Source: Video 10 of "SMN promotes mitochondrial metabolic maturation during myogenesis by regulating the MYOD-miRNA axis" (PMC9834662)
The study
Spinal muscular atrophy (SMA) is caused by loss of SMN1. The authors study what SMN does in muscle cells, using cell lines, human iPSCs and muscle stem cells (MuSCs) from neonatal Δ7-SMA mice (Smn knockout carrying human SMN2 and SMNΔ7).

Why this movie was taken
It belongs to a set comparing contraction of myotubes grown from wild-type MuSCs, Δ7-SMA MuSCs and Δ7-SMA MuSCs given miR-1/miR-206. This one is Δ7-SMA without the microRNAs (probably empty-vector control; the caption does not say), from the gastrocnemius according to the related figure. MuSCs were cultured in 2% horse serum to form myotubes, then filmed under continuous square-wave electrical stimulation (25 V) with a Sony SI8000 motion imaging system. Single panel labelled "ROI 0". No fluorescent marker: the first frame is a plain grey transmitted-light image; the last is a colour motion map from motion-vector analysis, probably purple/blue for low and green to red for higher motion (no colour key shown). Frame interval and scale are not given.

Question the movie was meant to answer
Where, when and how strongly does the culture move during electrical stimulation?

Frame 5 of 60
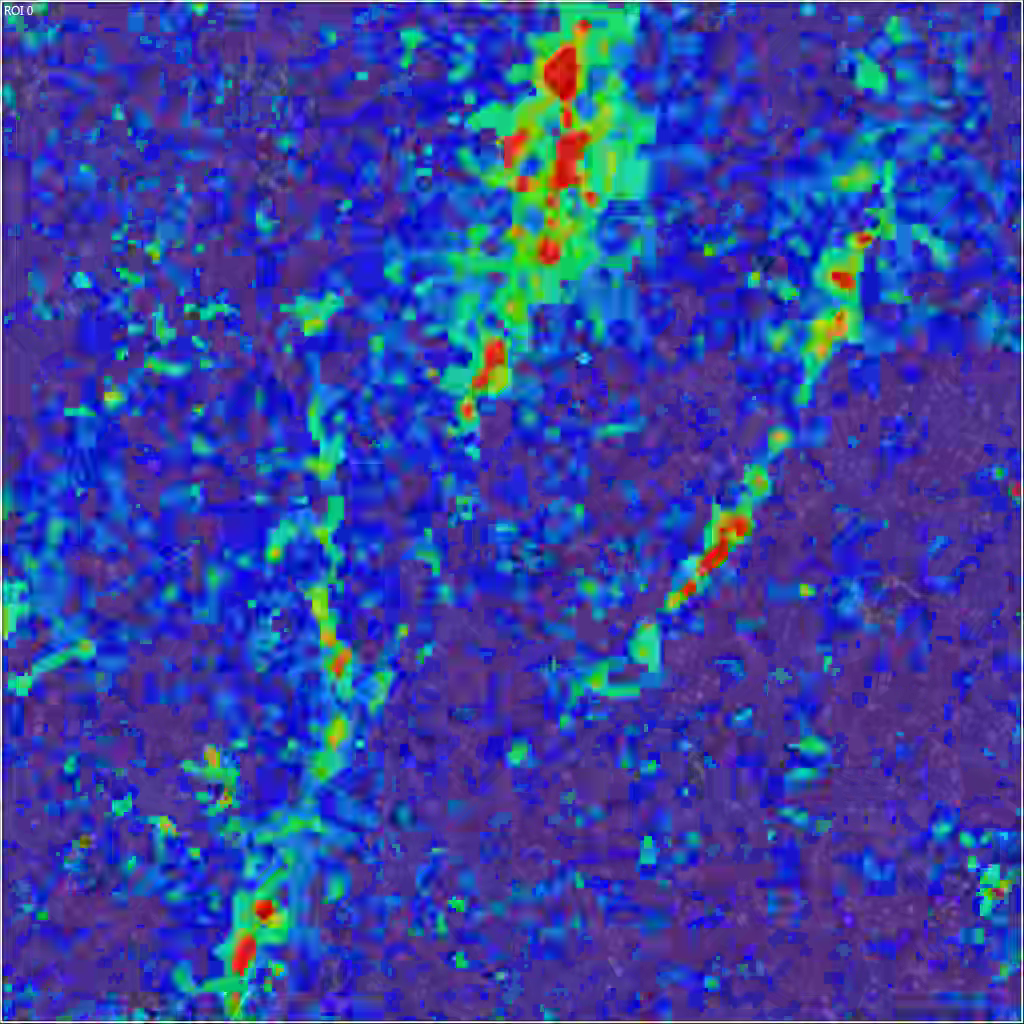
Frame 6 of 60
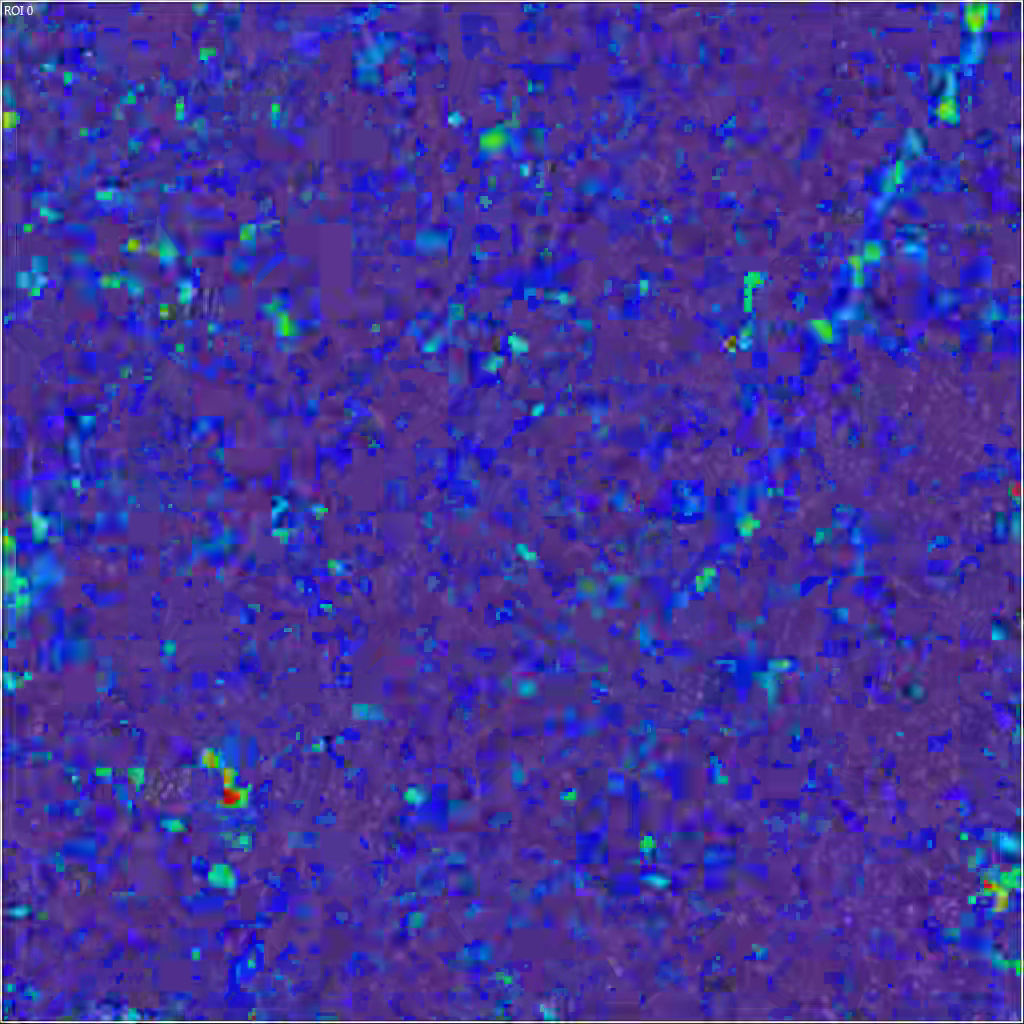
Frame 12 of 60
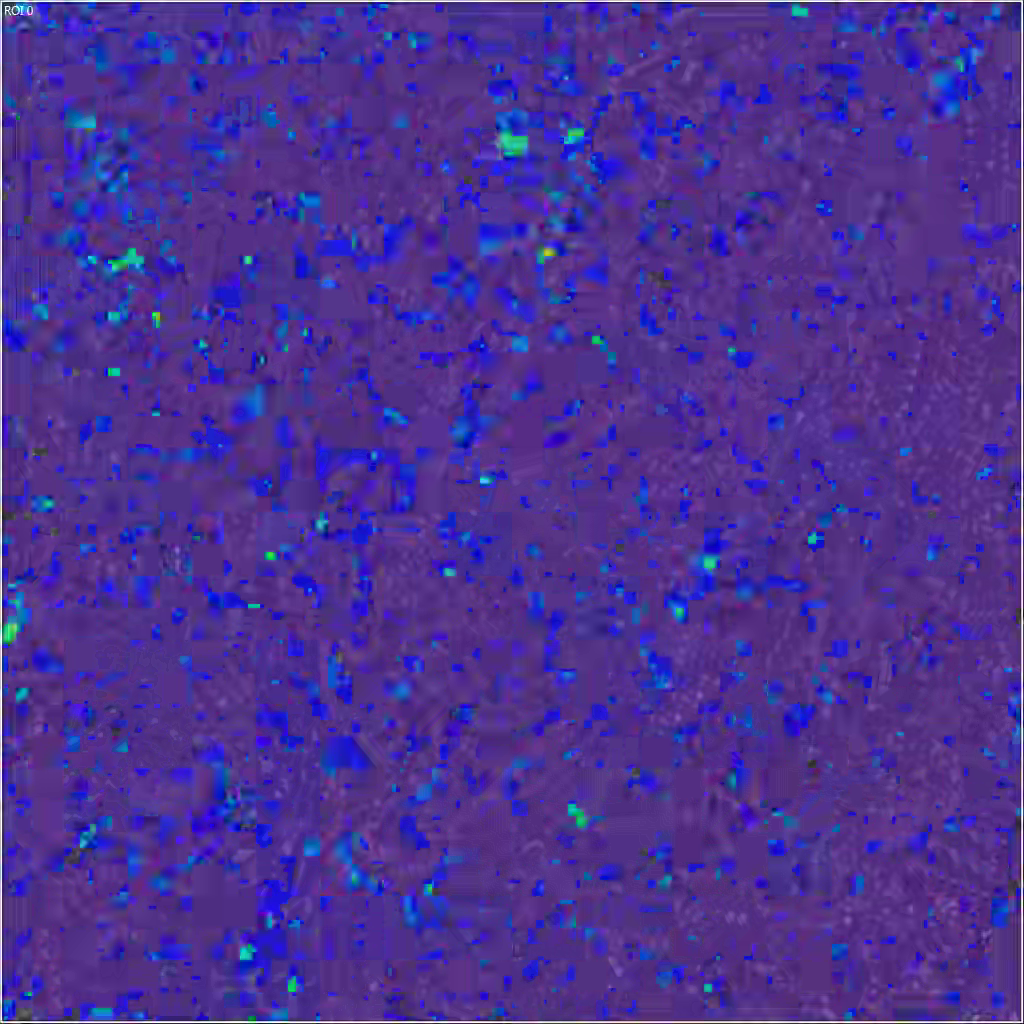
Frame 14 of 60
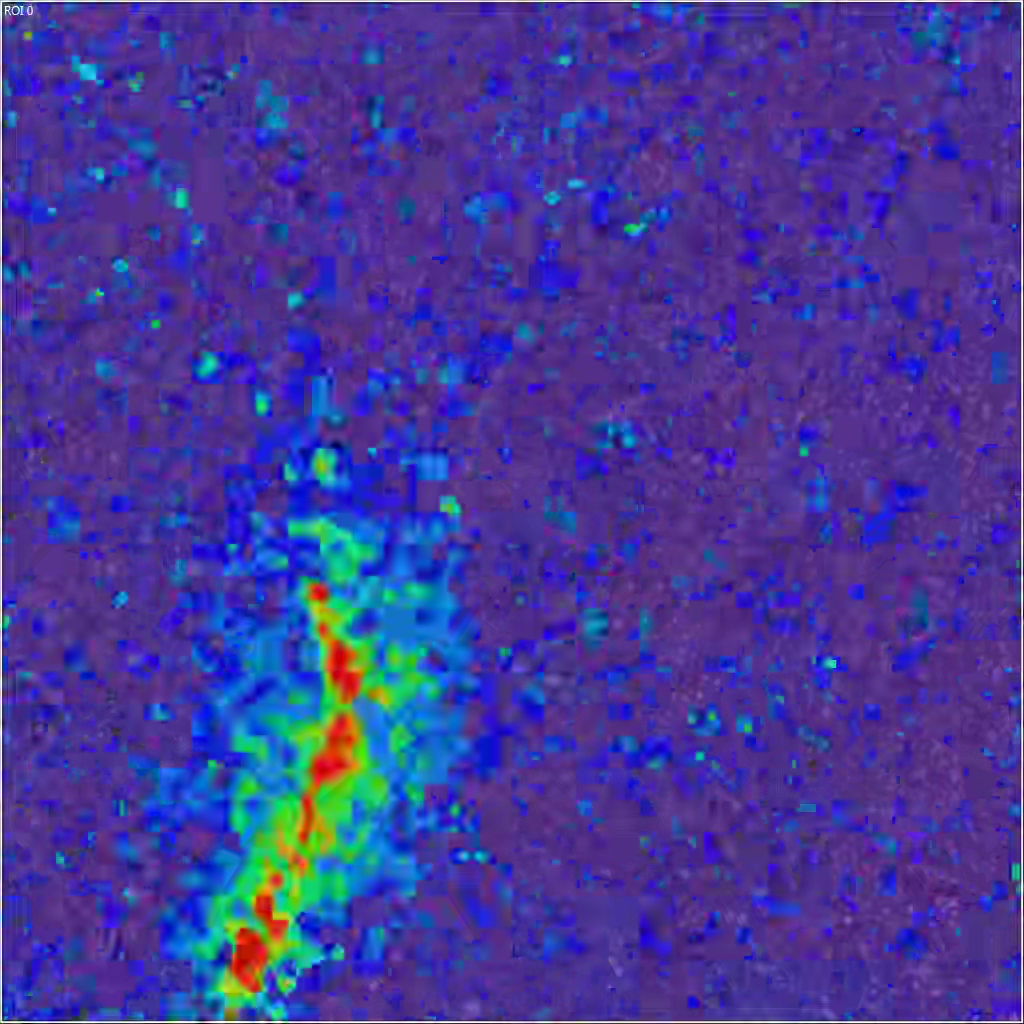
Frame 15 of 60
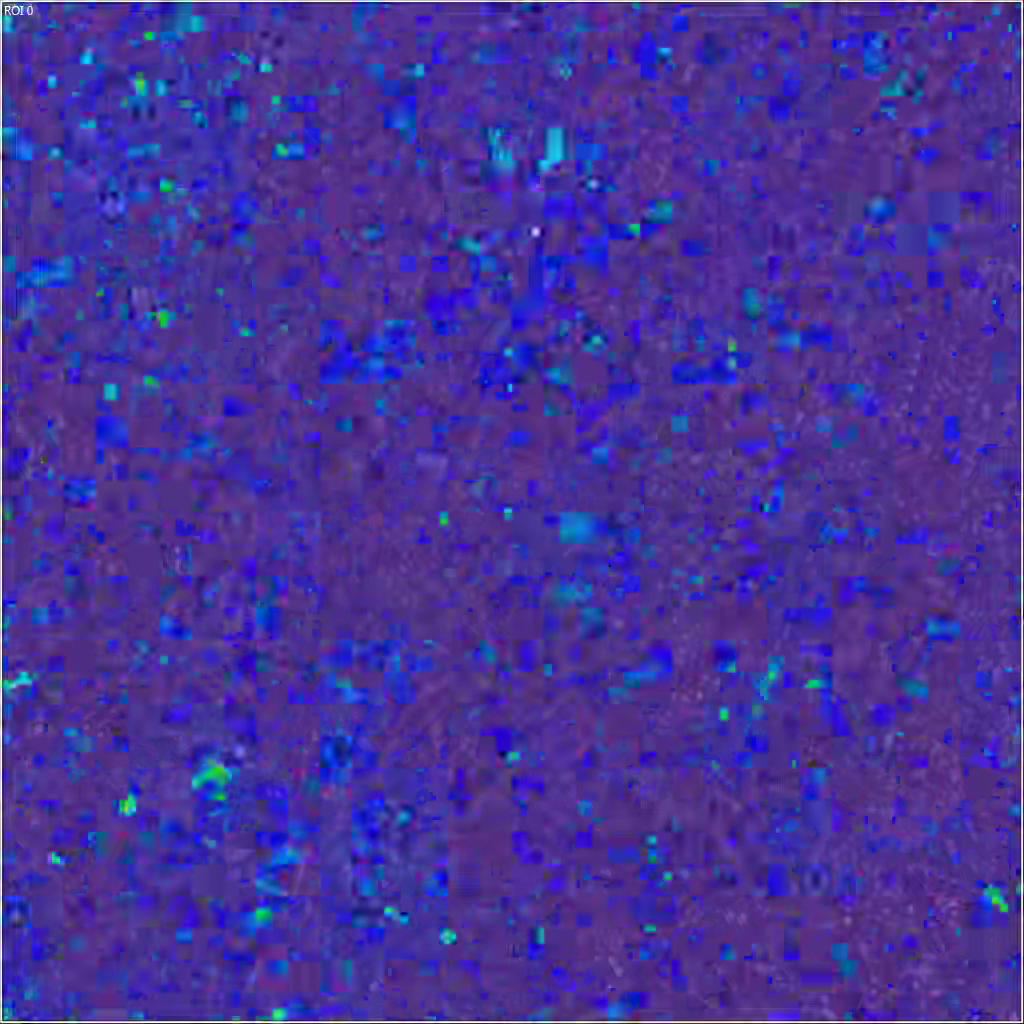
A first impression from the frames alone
Two distant stretches contract late in every round, with a lag near one and a half frames. Seen: the upper side stretch moves at frames 6-7, 23, 39 and 56. The opposite beaded stretch moves at frames 7 and 23, and earlier notes place it there in round three as well; at frame 56 it is weaker. The late motion is strong in rounds two and four, where the shared onset is split over two frames (21-22, 54-55). It is weak and split in rounds one and three, where the onset fits mostly in one frame. A true period near 16.5 frames with a fixed lag near 1.5 frames predicts this alternation. Earlier notes report that the ends of these stretches draw together in transmitted light, so this is shortening. Action potentials cross a myotube in milliseconds, so such a lag, if the frames are not very short, is hard to explain by conduction. Inference: slower excitation-contraction coupling, a separate cell lying end to end, or activation by stretch from the early cells. Frame 14 is a weak test: the pair contracted alone and neither late stretch visibly followed, but the pair is not attached to the side myotube.

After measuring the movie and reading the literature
Some muscle cells twitch late after each pulse
In one electrically stimulated muscle culture most cells shorten together but two distant stretches shorten later, by a nearly fixed delay, in each of four rounds; because a late group with a similar delay also appears in two of four other cultures, both given the microRNAs, the stimulus pattern is a more likely cause than a fault of the diseased cells, though this was not tested.

The cause could not be tested: no pulse record, pulse length or frame interval is available. What follows separates what is seen from what is inferred.

Seen: the main bundles move at frames 5, 21-22, 38 and 54-55. The upper side stretch moves late in 4 of 4 rounds (6, 23, 39, 56). The beaded stretch moves late clearly in 2 of 4 (23, 40) and weakly in the other two (7, 56). A clock of 16.5 frames with lags of about 1.35 and 1.75 frames accounts for all four rounds and for the alternation of strong and weak late frames, which is sampling of brief events.

The late motion is probably shortening. In Video 9 the far upper end of the side myotube moves down the fibre, while its middle is first pulled down and then reverses, in 4 of 4 rounds; the two parts of the beaded stretch converge in 4 of 4. Displacements are below one pixel, and part of the end motion already occurs at the early step, so Video 9 supports direction, not timing.

Elsewhere, a separate late group with a lag of 1.4-1.9 frames appears in 2 of 4 other motion maps, both from miR-treated cultures. In one, V12, 232 tiles lie near zero lag and 20 at 1.4-1.6, with none between 0.75 and 1.25. In the other, V6, the early onset is poorly fitted, so the lag is insecure. Neither wild-type map shows a clear fixed-lag group: V2 has a second motion that may be relaxation, and V8 has a late myotube of variable timing that does not fit the clock.

Inferred: two electrical events per cycle, such as the start and end of a long pulse, with different cells answering each (about 45%). The two lag classes and the similar lag in other cultures favour this, as does the absence of a late response after the single off-beat contraction at frame 14, though that pair is not attached to the side myotube. Against it, one late movement in V8 (29/30) follows an off-beat contraction, the lags are not identical, and a pixel count against random frames was marginal in V10 and not significant elsewhere. Slow coupling, long near-threshold latency and stretch activation remain open. A defect specific to untreated SMA cells is not supported, but with no clear late group in wild type, a genotype link is not excluded.

The paper reports peak velocity over the whole field, not regional timing. Recording a pulse marker while changing pulse length and polarity would decide: if the lag follows pulse length, it belongs to the stimulus.

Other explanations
(a) Slow excitation-contraction coupling or long near-threshold latency in some cells, about 25%. For: lags differ by region (1.35 to 1.9); triad defects are described in SMNΔ7 fibres (PMC11595111). Against: two lag classes in V10 and V12, and similar lags in two miR-treated cultures, so not specific to untreated SMA cells; the two wild-type maps show no clear fixed-lag group, so a link to genotype is not excluded. Needs calcium or voltage imaging: not possible here. 
(b) Stretch activation by the early cells, about 15%. For: the middle of the side myotube is pulled the lengthening way just before it shortens in 4 of 4 rounds, and the beaded lower end in 4 of 4; V8 frames 28 then 29/30. Against: nothing late after frame 14 (1 event, pair not attached, weak test); the late V12 myotube lies apart from the early group. Needs a myosin inhibitor. 
(c) Separate cell lying end to end: compatible with all; does not itself set a delay; needs a membrane stain. 
(d) Passive drag, recoil or relaxation, about 7%. Against: ends converge in 4 of 4 rounds and hold 3-5 frames in rounds 2-4. For: sub-pixel displacements; part of the end motion is already early. 
(e) Codec, sampling or colour-scale artefact, about 8%. For: aliasing explains the alternation; map compressed. Against: one lag fits four rounds, same place each time. 
(f) Slow conduction or calcium wave: intermediate lags expected; none seen between 0.75 and 1.25 frames in V10 or V12.

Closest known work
PMC9834662 (source, opened in passages and figures): same recording; peak velocity, no regional lag. 
PMC11595111 (nearest independent paper opened, in passages): triad and SR defects in P5 SMNΔ7 fibres, suggesting decoupling; ultrastructure, no contraction timing. 
PMC8615222 (opened in passages): SI8000 motion imaging of stimulated DMD myotubes; no regional lag in the passages seen. 
PMC3534077 (abstract only): C2C12 myotubes paced at 1 Hz with 3 ms pulses, about 80% contract; no late class mentioned. 
PMC8534131 (abstract opening only): contraction of stimulated iPSC myotubes. 
Make and break excitation with long pulses is established physiology, recalled and not opened; no myotube paper on it was found. Left as new: only the description of a second, fixed-lag group of myotubes in these recordings; its cause is open.

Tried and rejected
First optical-flow run gave no output; rerun at half resolution. Repeat-late pixel count against random frames: V10 63 against a 95% limit of 56, marginal; V12 554 against 694, V6 0 against 518, V8 0: none significant. That test mixes in relaxing tissue and assumes every round is sampled, so a comb-phase fit per tile was used; it was chosen after seeing the movies and has no random control. The comb fails in V8, whose few passing tiles lie 8 frames off the clock. Video 9 was not used for sub-frame timing.

